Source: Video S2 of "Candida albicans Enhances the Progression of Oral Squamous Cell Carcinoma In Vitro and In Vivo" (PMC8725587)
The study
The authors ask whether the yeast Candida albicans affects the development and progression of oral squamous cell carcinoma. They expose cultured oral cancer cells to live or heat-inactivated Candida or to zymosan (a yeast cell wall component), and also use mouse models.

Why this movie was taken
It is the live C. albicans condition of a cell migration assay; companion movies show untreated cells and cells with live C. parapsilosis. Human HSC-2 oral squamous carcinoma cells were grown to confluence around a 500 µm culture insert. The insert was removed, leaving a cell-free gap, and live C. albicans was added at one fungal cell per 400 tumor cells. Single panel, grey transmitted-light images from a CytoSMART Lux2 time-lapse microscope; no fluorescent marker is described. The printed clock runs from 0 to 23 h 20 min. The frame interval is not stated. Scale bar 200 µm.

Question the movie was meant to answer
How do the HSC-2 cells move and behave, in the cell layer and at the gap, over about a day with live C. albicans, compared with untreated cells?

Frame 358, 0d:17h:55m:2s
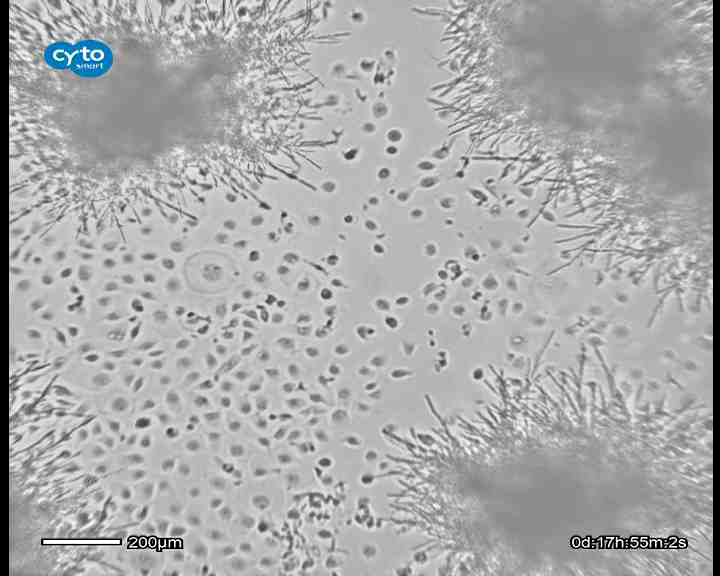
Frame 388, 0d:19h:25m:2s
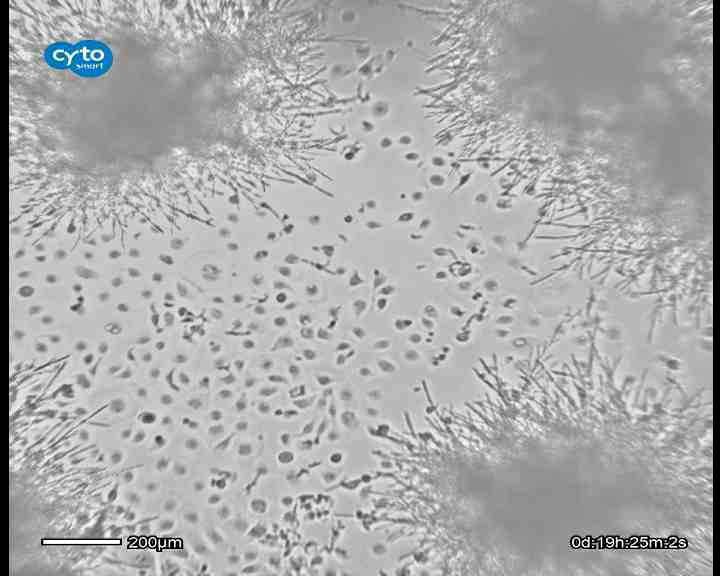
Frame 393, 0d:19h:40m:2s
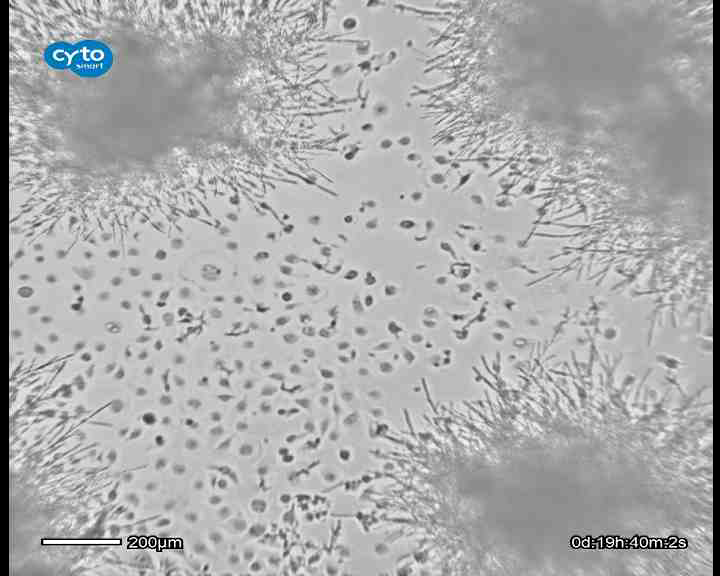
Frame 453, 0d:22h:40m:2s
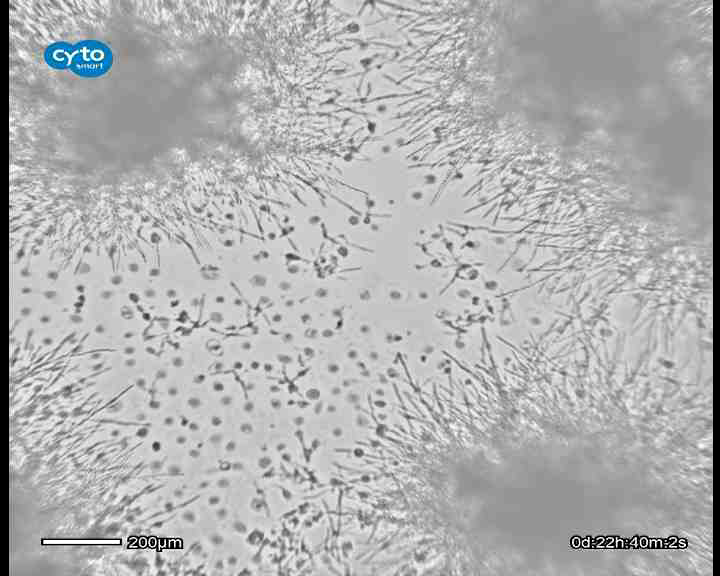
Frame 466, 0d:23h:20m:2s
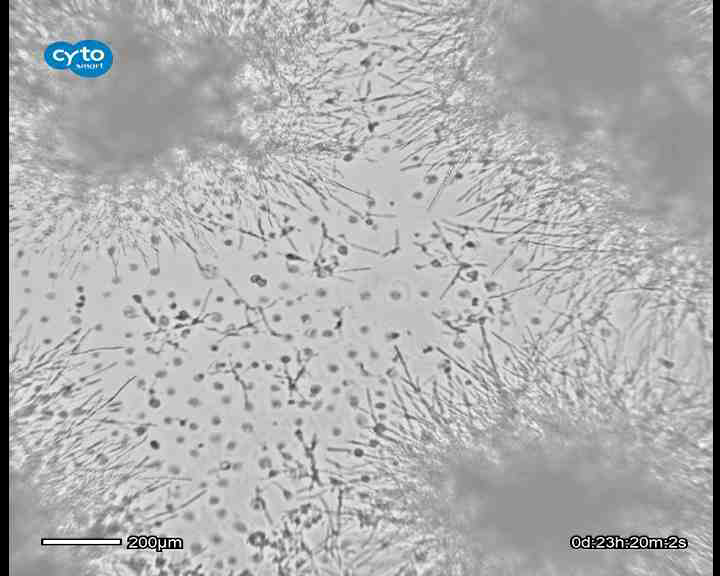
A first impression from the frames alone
Tumor cells stop crawling almost together although free space surrounds them. Seen: cells lose spindle shapes and become pale and round. Median speed falls from about 15 µm/h near 19 h 40 to under 10 µm/h by 20 h 40, and few cells move clearly after 21 h 20. Crowding cannot explain this, because the layer is sparse and the gap is open. Established: dense C. albicans consumes glucose, changes pH and secretes candidalysin. Inference: the near-synchrony across cells with and without visible contact favours a diffusible or bulk-medium cause, such as depletion, pH or toxin crossing a threshold. Arrest and death cannot be separated without a viability marker.

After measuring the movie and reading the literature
Cancer cells gradually stop crawling as Candida overgrows
In one culture being overgrown by Candida albicans, 83 of 89 mouth cancer cells followed individually slowed to less than half their earlier speed by about 22 to 23 hours, over roughly three hours and without starting at the nearest fungus, although open space remained around them.

First, what cannot be tested: there is one C. albicans movie, no untreated movie reaches 20 h, and nothing measures viability, nutrients, oxygen, pH or toxin.

What is seen is a real loss of motility. I removed repeated frames and tracked cells in 281 images 5 min apart. Of 89 compact cells that were crawling at 16.5-18.5 h, 83 end below half their own speed and 67 below 5 µm/h; in the preceding window of equal length only 37 and 6 of 138 did so. The central median holds near 19-21 µm/h up to 17.5 h and falls to 3.8 at 23.2 h, the level of the slowest objects. There is no drift, and cells and thin filaments stay resolved despite some loss of sharpness.

The first reader's near-simultaneous stop is too strong. The population takes 2.9 h to fall, centred at 20.1 h. Only 32 of 89 cells stop within the best single hour. Slowing begins by about 18.5 h and continues a longer decline from 52 µm/h at 7 h. Rounding is visible by eye but not in measured aspect ratio, and most paling came earlier.

Does arrest spread from the fungus? The first reader named this as the test that would refute a shared cause. In filtered cells it does not: those within 15 µm of a detected filament or colony stop at a median 21.75 h, those beyond 80 µm at 20.29 h (rho -0.26, p=0.012), and 41 of 43 cells more than 200 µm from a colony also arrest. An earlier unfiltered analysis gave a weak trend the other way (rho +0.21), so the spatial evidence is modest. It favours a change in the shared medium over contact, without identifying it. Ordinary slowing with age stays possible: untreated cells also slow, to about 16 µm/h by 16 h, but at confluence.

Arrest and death remain unseparated. One giant cell loses its rim; unchanged BrdU and predicted inhibition of apoptosis lean the other way.

The source paper counts detached cells (Fig. 2) and I found no report of the arrest. Its 24-h glyceraldehyde-3P of 0.068 of control fits starvation, though C. parapsilosis lowers it too. Late host failure through glucose depletion is known in macrophages, and other live Candida species slow oral wound closure. This is a well-timed new instance of a known kind, useful mainly as a caution for 24-h readouts.

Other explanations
1. Contact or local damage by hyphae and candidalysin (about 15% as main cause). For: unfiltered edge lag; candidalysin is found in invasion pockets (PMC8755444). Against: filtered cells nearest to fungus stop no earlier, if anything later. A secreted toxin acting through the medium would belong to the shared-medium explanation and is not excluded.
2. Death rather than arrest (compatible with any cause; open, near even). For: one giant cell loses its rim; many cells become static discs. Against: no marker; optical contrast falls; 24-h BrdU at the same 400:1 dose is unchanged, although that signal can be cumulative.
3. Ordinary slowing with culture age (about 15%). For: untreated cells slow from 59 to 15 µm/h between 6 and 16 h, and no untreated movie reaches 20 h. Against: those cells are confluent, these have space; and 83/89 versus 37/138 in the preceding window marks an added late drop.
4. Incubator or handling disturbance near 19h25 (about 5%). For: a shadow passes. Against: decline starts earlier; no field shift.
5. Focus or tracking artefact (about 5%). For: some sharpness loss. Against: small features stay resolved and the same tracker finds fast cells earlier.

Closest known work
Nearest: PMC5508356 (opened, passages), oral epithelial scratch assay with HO-1-N-1 cells. Viable C. glabrata and C. kefyr slow closure and consume oxygen; heat-killed cells do not inhibit; C. albicans conditioned medium only slightly (88.9 vs 100), which speaks mildly against a secreted factor. Viable C. albicans could not be assayed because the biofilm hid the scratch. Same: lost migration of an oral carcinoma line with live Candida. Left as new: single-cell timing with live C. albicans, and no earlier arrest near the fungus, in one movie.
PMC7433900 (opened, passages): macrophages with C. albicans die late and fast once glucose is depleted. Same: delayed population-wide host failure under overgrowth. Differs: macrophages, metabolic tests done, death rather than motility.
PMC8755444 (opened, passages): local candidalysin damage and repair in epithelial cells; motility not found in the passages read.
PMC6189146 (abstract only): candidalysin cytolysis and late glucose depletion in macrophages.
PMC8725587 (source, opened).

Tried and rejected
Repeated frames: removed. Drift: none. Shadow at 19h25 as trigger: slowing starts earlier. Sharp synchronous stop: rejected, best single hour holds 32/89. Outward spread from colonies: weakly present in unfiltered tracks, with overlapping intervals after shape filtering, and reversed in sign for nearest-filament distance. The first nearest-filament mask wrongly covered most cells and is discarded; only its cell counts and earlier-window comparison are used. Automated rounding and halo showed no step. Tracked cells are survivors of the tracker and shape filter, so cells in dense hyphae are not represented. Scale bar taken as 79 px by eye, an error of a few percent.

